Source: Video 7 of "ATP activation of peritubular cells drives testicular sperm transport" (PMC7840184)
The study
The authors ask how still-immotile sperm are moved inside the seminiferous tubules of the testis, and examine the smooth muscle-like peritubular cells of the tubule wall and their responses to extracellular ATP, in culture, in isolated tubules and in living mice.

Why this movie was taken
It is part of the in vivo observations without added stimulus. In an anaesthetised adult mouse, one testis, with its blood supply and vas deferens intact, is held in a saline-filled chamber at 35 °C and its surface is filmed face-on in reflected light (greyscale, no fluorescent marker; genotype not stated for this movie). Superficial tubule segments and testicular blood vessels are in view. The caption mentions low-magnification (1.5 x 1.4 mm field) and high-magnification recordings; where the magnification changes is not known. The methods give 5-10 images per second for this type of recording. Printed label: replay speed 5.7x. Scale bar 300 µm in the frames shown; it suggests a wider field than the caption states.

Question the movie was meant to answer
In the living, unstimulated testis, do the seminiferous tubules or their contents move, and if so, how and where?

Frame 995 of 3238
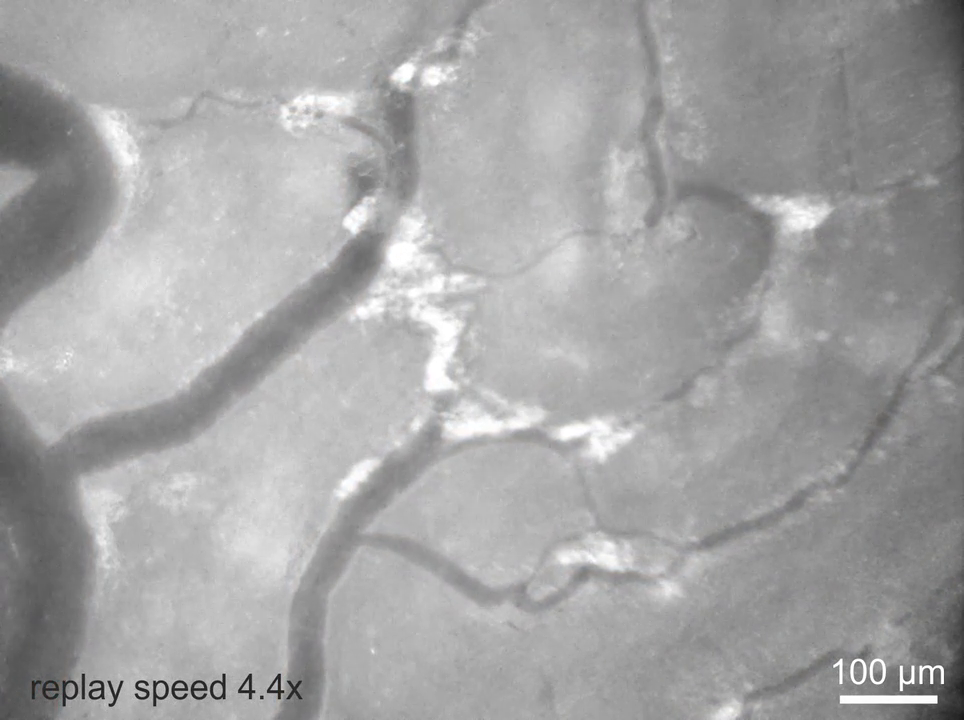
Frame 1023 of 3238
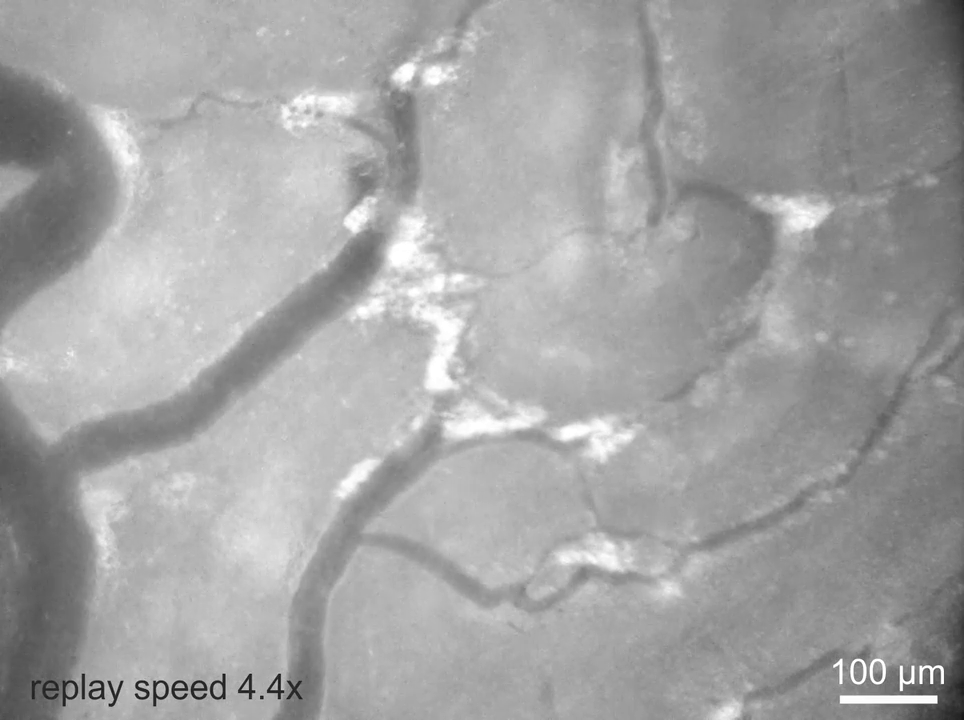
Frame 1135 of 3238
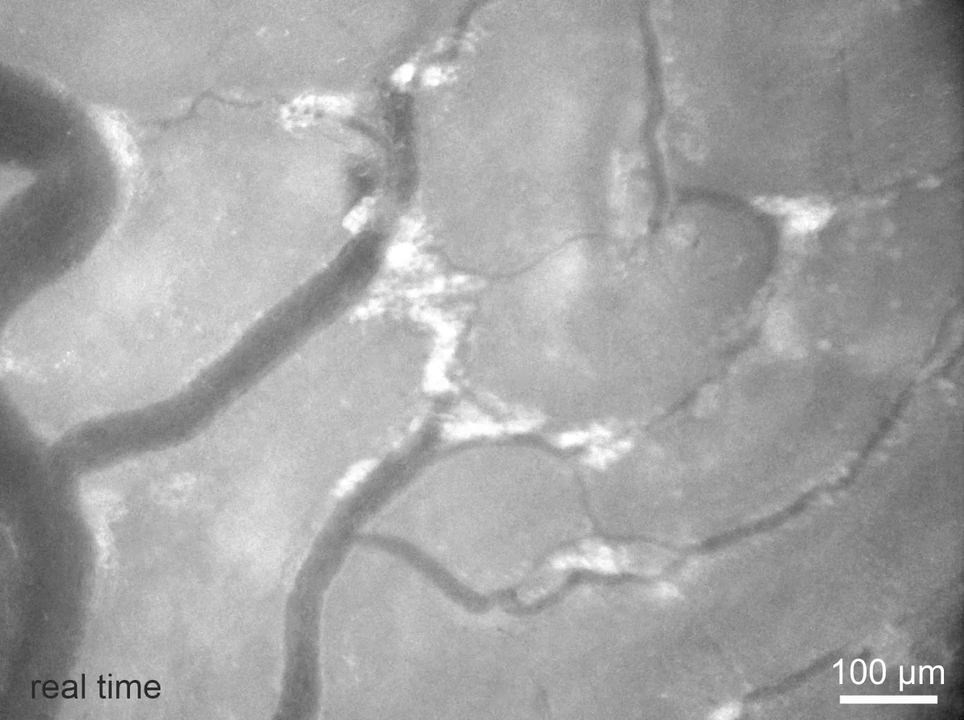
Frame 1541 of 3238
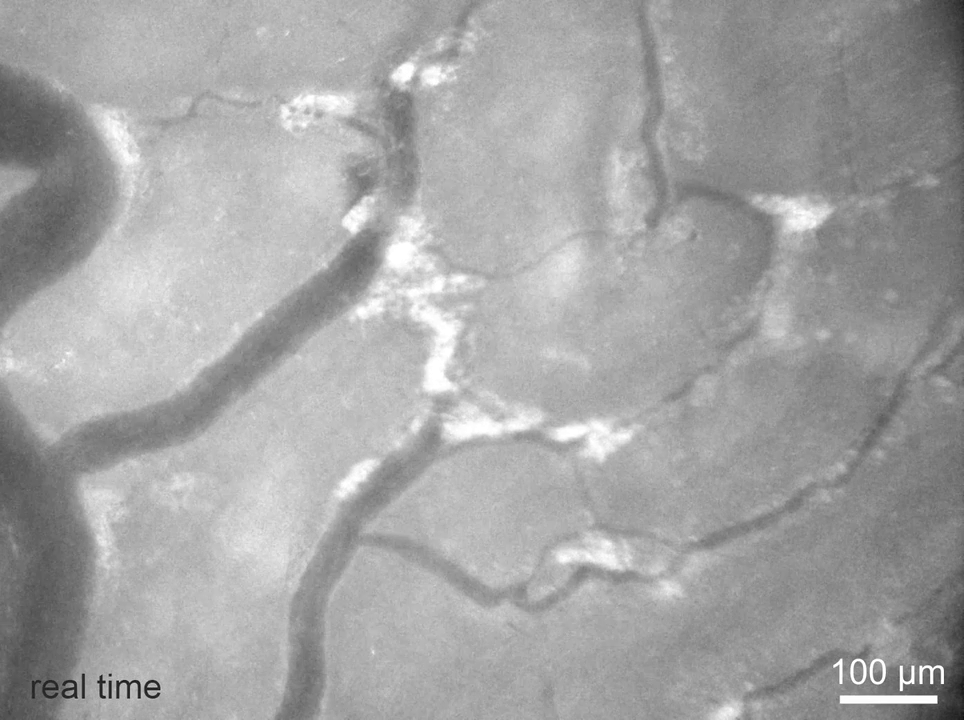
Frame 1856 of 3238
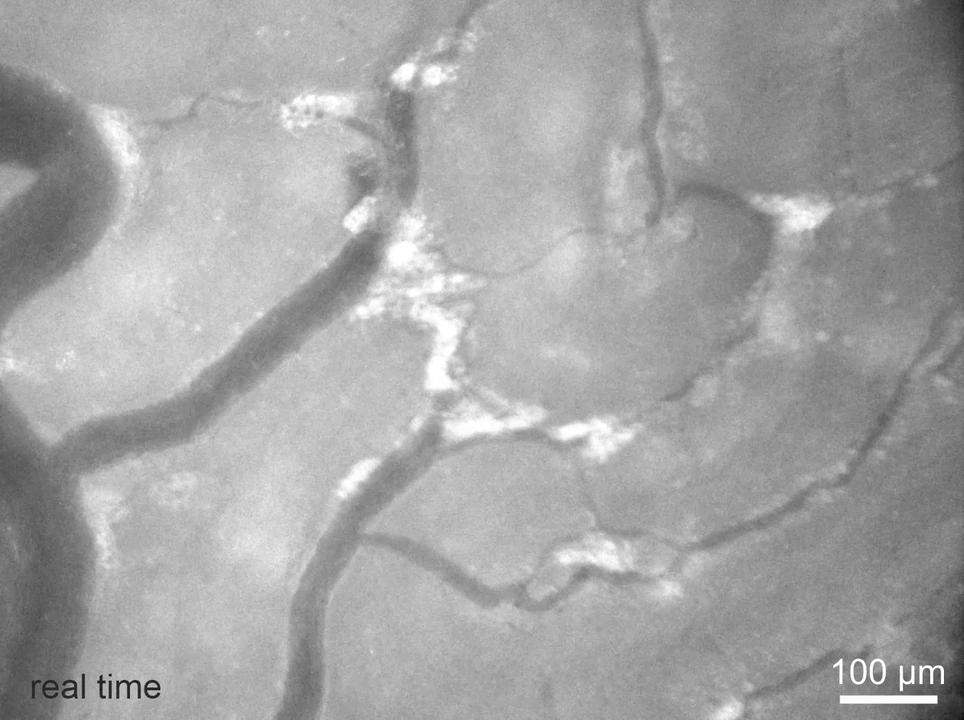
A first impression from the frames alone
The wave goes the long way round the bend and does not jump between touching limbs. Seen: the darkening front runs along the outer limb, turns the bend and then runs the length of the inner limb, although the limbs lie against each other across a narrow cleft. The hook beside the bend does not fire until some 350 frames after the front has left. Established knowledge: peritubular cells respond to extracellular ATP, which could in principle diffuse across a cleft. Inference: this geometry is a natural control. The signal seems confined to one sheath or lumen, by cell-to-cell coupling, stretch by displaced fluid, or rapidly degraded messenger, and not broadcast through the interstitium.

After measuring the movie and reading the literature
Tubule contraction wave follows the bend, without jumping
In a living mouse testis, one contraction wave ran down one arm of a U-shaped sperm-producing tubule, round the bend and up the other arm rather than crossing the narrow gap, a route the authors' own overlay already draws.

Seminiferous tubules are wrapped in contractile peritubular cells that can respond to ATP. If an active stretch released enough messenger into the tissue space, a wave might jump to a touching tubule. A hairpin offers a test: its limbs are close in space but far apart along the tubule.

The tests that would settle the cause are missing: calcium in both cleft walls of the hairpin, and block of ATP, its breakdown or cell coupling. None can be run on these files.

The observation holds in 1 of 1 wave that can be resolved. A darkening band runs along the outer limb, turns the bend and runs up the inner limb. Inner-limb points lag the nearest outer-limb points by a median 59 frames; the lag follows distance along the tubule (rho 0.95) and not distance across (rho 0.02). Far inner points stay near baseline while the outer limb is dark, then drop as deeply. Against this, order within the outer limb cannot be fitted, points nearer the bend darken weakly early, and two small early patches lie beside the upper inner limb, one of them unexplained.

Video 6 gives one calcium event. Tubule 3's walls rise strongly (z 46 and 48). Of three neighbours, tubule 1's facing wall is silent (z 0.7), tubule 2 has one spot lighting at the same moment (z 17, about 15% of the size), and tubule 4 is unclear because it was already raised. So there is no full spread to neighbours, but complete silence is not shown.

The interpretation is only partly supported. Seen: path order in one wave. Untested: whether ATP was released, and whether coupling, stretch, displaced fluid or a short-lived messenger carries the wave. The darkening is not calcium and does not resolve the cleft walls. The hook fails as a control: in the low-magnification recording it fires in the same three bursts as the hairpin, leading by about 12 movie frames (correlation 0.53, shuffled limit 0.26), so the two may be linked.

The paper already holds the core. Video 7's overlay draws the wave round this bend. Figure 7C straightens what looks like the same hairpin and plots the wave in order. The text says neighbours are not synchronised and can move passively without calcium, and leaves gap-junction coupling open. What is left is the across-the-gap comparison, in one wave.

Figure 7C's arrow runs opposite to the Video 7 overlay. If both are right, waves may travel either way; the sparse low-magnification frames cannot test it.

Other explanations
1. Messenger released into the interstitium but too weak or too quickly degraded to trigger the neighbour: for, the paper cites rapid degradation and finds ATP signals only in exposed regions; against, it puts the paracrine radius at a few hundred um, wider than the cleft. Untested here; about 35% as a contributor.
2. Inner limb not excitable at the moment of a broadcast: against, it fires within about 34-80 frames; about 10%.
3. Passive displacement or luminal content rather than active contraction in one limb: passive shifts are plain around the hairpin; against, the axial band darkens in order. About 15% as the full account.
4. Global light or focus change: unlikely. A far-left reference was subtracted; two other regions (left tubule, lower region) changed by 0.0 and -0.4.
5. Weak cross-gap influence: for, the tubule 2 spot in Video 6 and the early patches; about 15%.
6. Hook not an independent control: in the 5.7x part hook activity leads hairpin activity by about 12 movie frames in three bursts (correlation 0.53, shuffled 95% limit 0.26). Shared drive, the same tubule or passive motion; about 50%. The hook's delay is dropped as evidence.

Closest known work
PMC7840184 (source, opened in passages) is nearest: same path-ordered wave in what looks like the same hairpin, unsynchronised neighbours, passive movement without calcium. Left as new: only the lag-by-path versus lag-by-gap comparison, in one wave. PMC13399359 (opened in passages): intravital calcium by cell type; sustained Sertoli signals synchronise across tubules, and its peritubular data are from periods without coordinated contractions, so it does not test this. PMC9037061 (review, opened in passages): purinergic control of peritubular cells; no cross-tubule test in the passages returned. PMC3765674: search opening only, not opened; isolated tubules.

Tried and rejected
A fixed centre line missed the dark ridge in the outer limb and gave ragged onsets, so the ridge was searched on both sides (a check failed). More waves were sought in the 5.7x recording, but kept frames are about 34 real-time frames apart and a hairpin transit takes about 90; at 2581 and 3151 both limbs darken in the same kept step, so order and direction cannot be read. These events neither support nor refute the claim. Speed in mm/s was not given because the frame rate is unknown. Searches in checks returned mostly unrelated papers.

